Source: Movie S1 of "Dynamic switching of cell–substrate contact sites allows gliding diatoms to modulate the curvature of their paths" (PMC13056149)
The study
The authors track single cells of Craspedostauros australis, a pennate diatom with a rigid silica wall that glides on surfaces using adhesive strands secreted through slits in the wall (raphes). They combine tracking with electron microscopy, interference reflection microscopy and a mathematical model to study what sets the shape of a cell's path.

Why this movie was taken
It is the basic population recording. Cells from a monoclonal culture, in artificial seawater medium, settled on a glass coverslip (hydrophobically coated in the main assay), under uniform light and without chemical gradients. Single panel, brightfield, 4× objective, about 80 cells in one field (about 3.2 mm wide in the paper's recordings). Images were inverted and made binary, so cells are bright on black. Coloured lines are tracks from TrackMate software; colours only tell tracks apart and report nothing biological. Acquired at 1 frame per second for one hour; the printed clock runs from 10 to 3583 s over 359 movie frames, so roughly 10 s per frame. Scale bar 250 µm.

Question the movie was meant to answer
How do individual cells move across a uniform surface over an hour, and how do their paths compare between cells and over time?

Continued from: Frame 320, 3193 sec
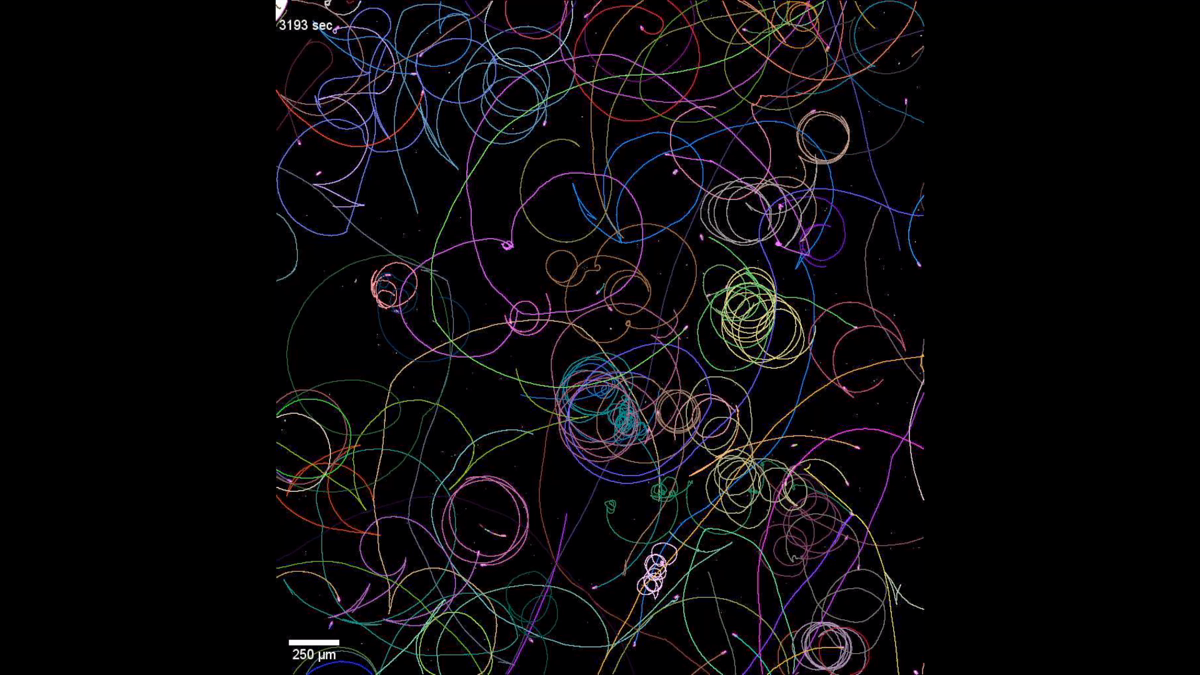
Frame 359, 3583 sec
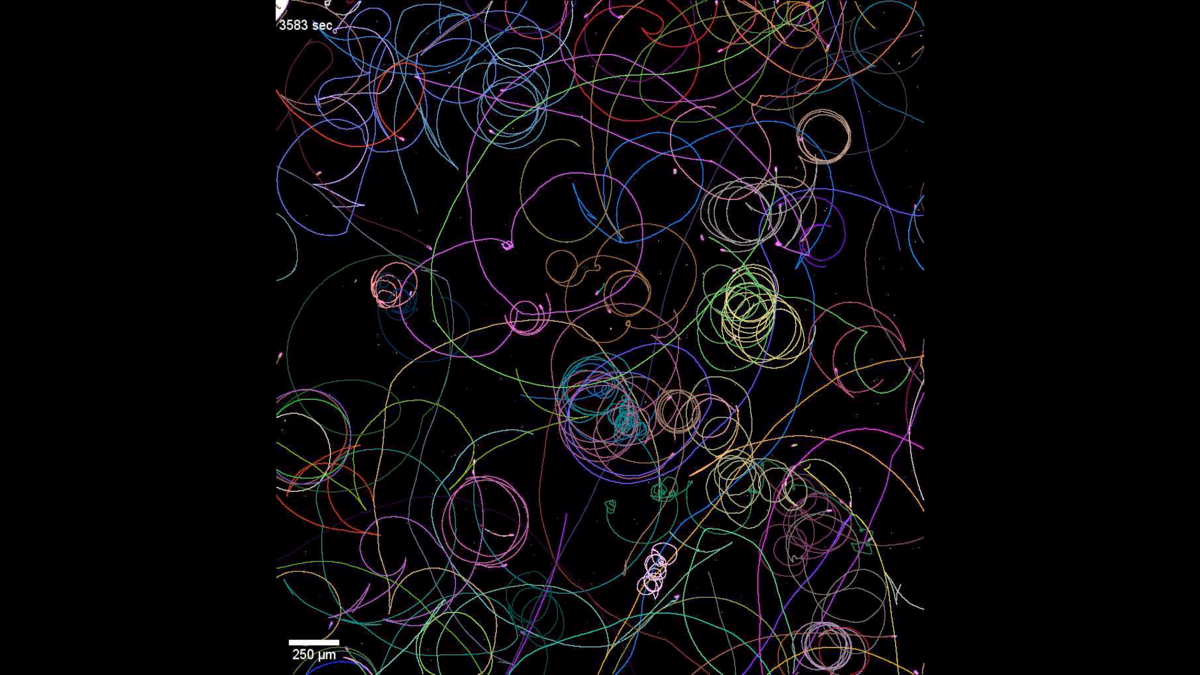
The cells end the hour still changing curvature and drive, not settling into one gliding mode. At the upper left, a wide-arc cell tightens from an arc about 750 µm across into an elongated loop roughly 240 by 380 µm, keeping its turning side without a cusp. A shifting raphe contact or increasing tilt fits this better than a motor reversal.

The looper right of centre that had escaped onto a straighter path makes a sharp cusp after 3193 s and then bends into an arc about 300 µm across, so its escape was brief. Reversal with a changed grip is likely. Even a steady circler switches drive: the lower-left one slows almost to a stop, reverses at about 3280 s and creeps back nearly along its own circle.

Other cells hold their mode: the upper-right circler adds most of another near-overlapping lap, while a nearly straight glider covers about 1.3 mm at roughly 3.4 µm/s, crossing old loops without clear deflection. Trail following remains unsupported. Across this clone, differences both between cells and within one cell over time probably reflect changing adhesion and motor states on a fixed raphe geometry, but tracks alone cannot show the contacts.

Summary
Each rigid-walled *C. australis* cell glides on strands secreted through its raphes. From other work, actin–myosin probably pulls these strands, and several myosins of this species run opposite to the gliding cell (PMC11420354), so grip and motor direction on a fixed raphe set the path. At 10–40 s some cells already glided at about 2–5 µm/s with no shared heading, while about a third sat almost still. By 490 s cells showed circles, wide arcs, spirals, near-straight runs, tight curls and cusped reversals, and some idle cells had started moving. From 941 s modes proved both durable and exchangeable. A lower-right cell repeated circles of about 240 µm, while a wide-arc cell left of centre curled by 640 s, left by about 1020 s and resumed bending to the same side. By 1842 s two cells that had been reversing circled steadily, and a central circler had fallen into tight curls as it met a neighbour. Switching continued to 3583 s beside persistent circlers, one of which slowed and reversed. Shifting adhesion and motor states probably explain this, but contacts were not visible.

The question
The movie answers the descriptive question clearly for cells that stay in view. Cells glide in smooth curves far more often than in straight lines, and share no direction; clockwise and counter-clockwise stretches are about equally common. Paths differ widely between clonal neighbours (490 s), from curls of tens of micrometres to arcs several hundred micrometres across and straight runs above 1 mm. Over the hour, individual cells hold a turn for many laps, drift in radius, reverse or switch mode (1391, 2743 and 3583 s). It answers only partly how common each mode is, because cells leave the field and accumulated tracks overlap. It cannot show what sets path shape.

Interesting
1. A cell's turn often outlasts its radius, and follows its body through reversals. The wide-arc cell curled, escaped and bent the same way; at most cusps that could be measured (14 of 20) the path stayed curved toward the same flank, so clockwise became counter-clockwise. Raphe geometry might set the flank and contact size the radius. The pattern is fairly clear; the cause is a guess, though in an interference-reflection recording from the same study a cell curled while only one half held the glass and ran straight once both halves gripped. Test: combine signed curvature over time with contact imaging and later electron microscopy of the same cells.

2. Some cells change bend without a cusp, such as the central cell that left its 700 µm lap before 2292 s. Grip may shift between raphe segments, or the cell may tilt, without motor reversal. I am confident of the event, less of the cause. Test: high-magnification contact imaging during a flip.

3. Cells cross older paths with little deflection: across roughly 1,200 crossings the bend changed by a median of 5.0°, against 4.4° elsewhere. One cell ran along a neighbour's earlier arc for about 110 µm near 300 s, but it was already heading that way and left on the same heading. Mucilage trails therefore seem weak guides here. Confidence is moderate, because circling regions are both curvier and more crossed, and trails were not imaged. Test: label mucilage and compare curvature at real and randomised crossings.

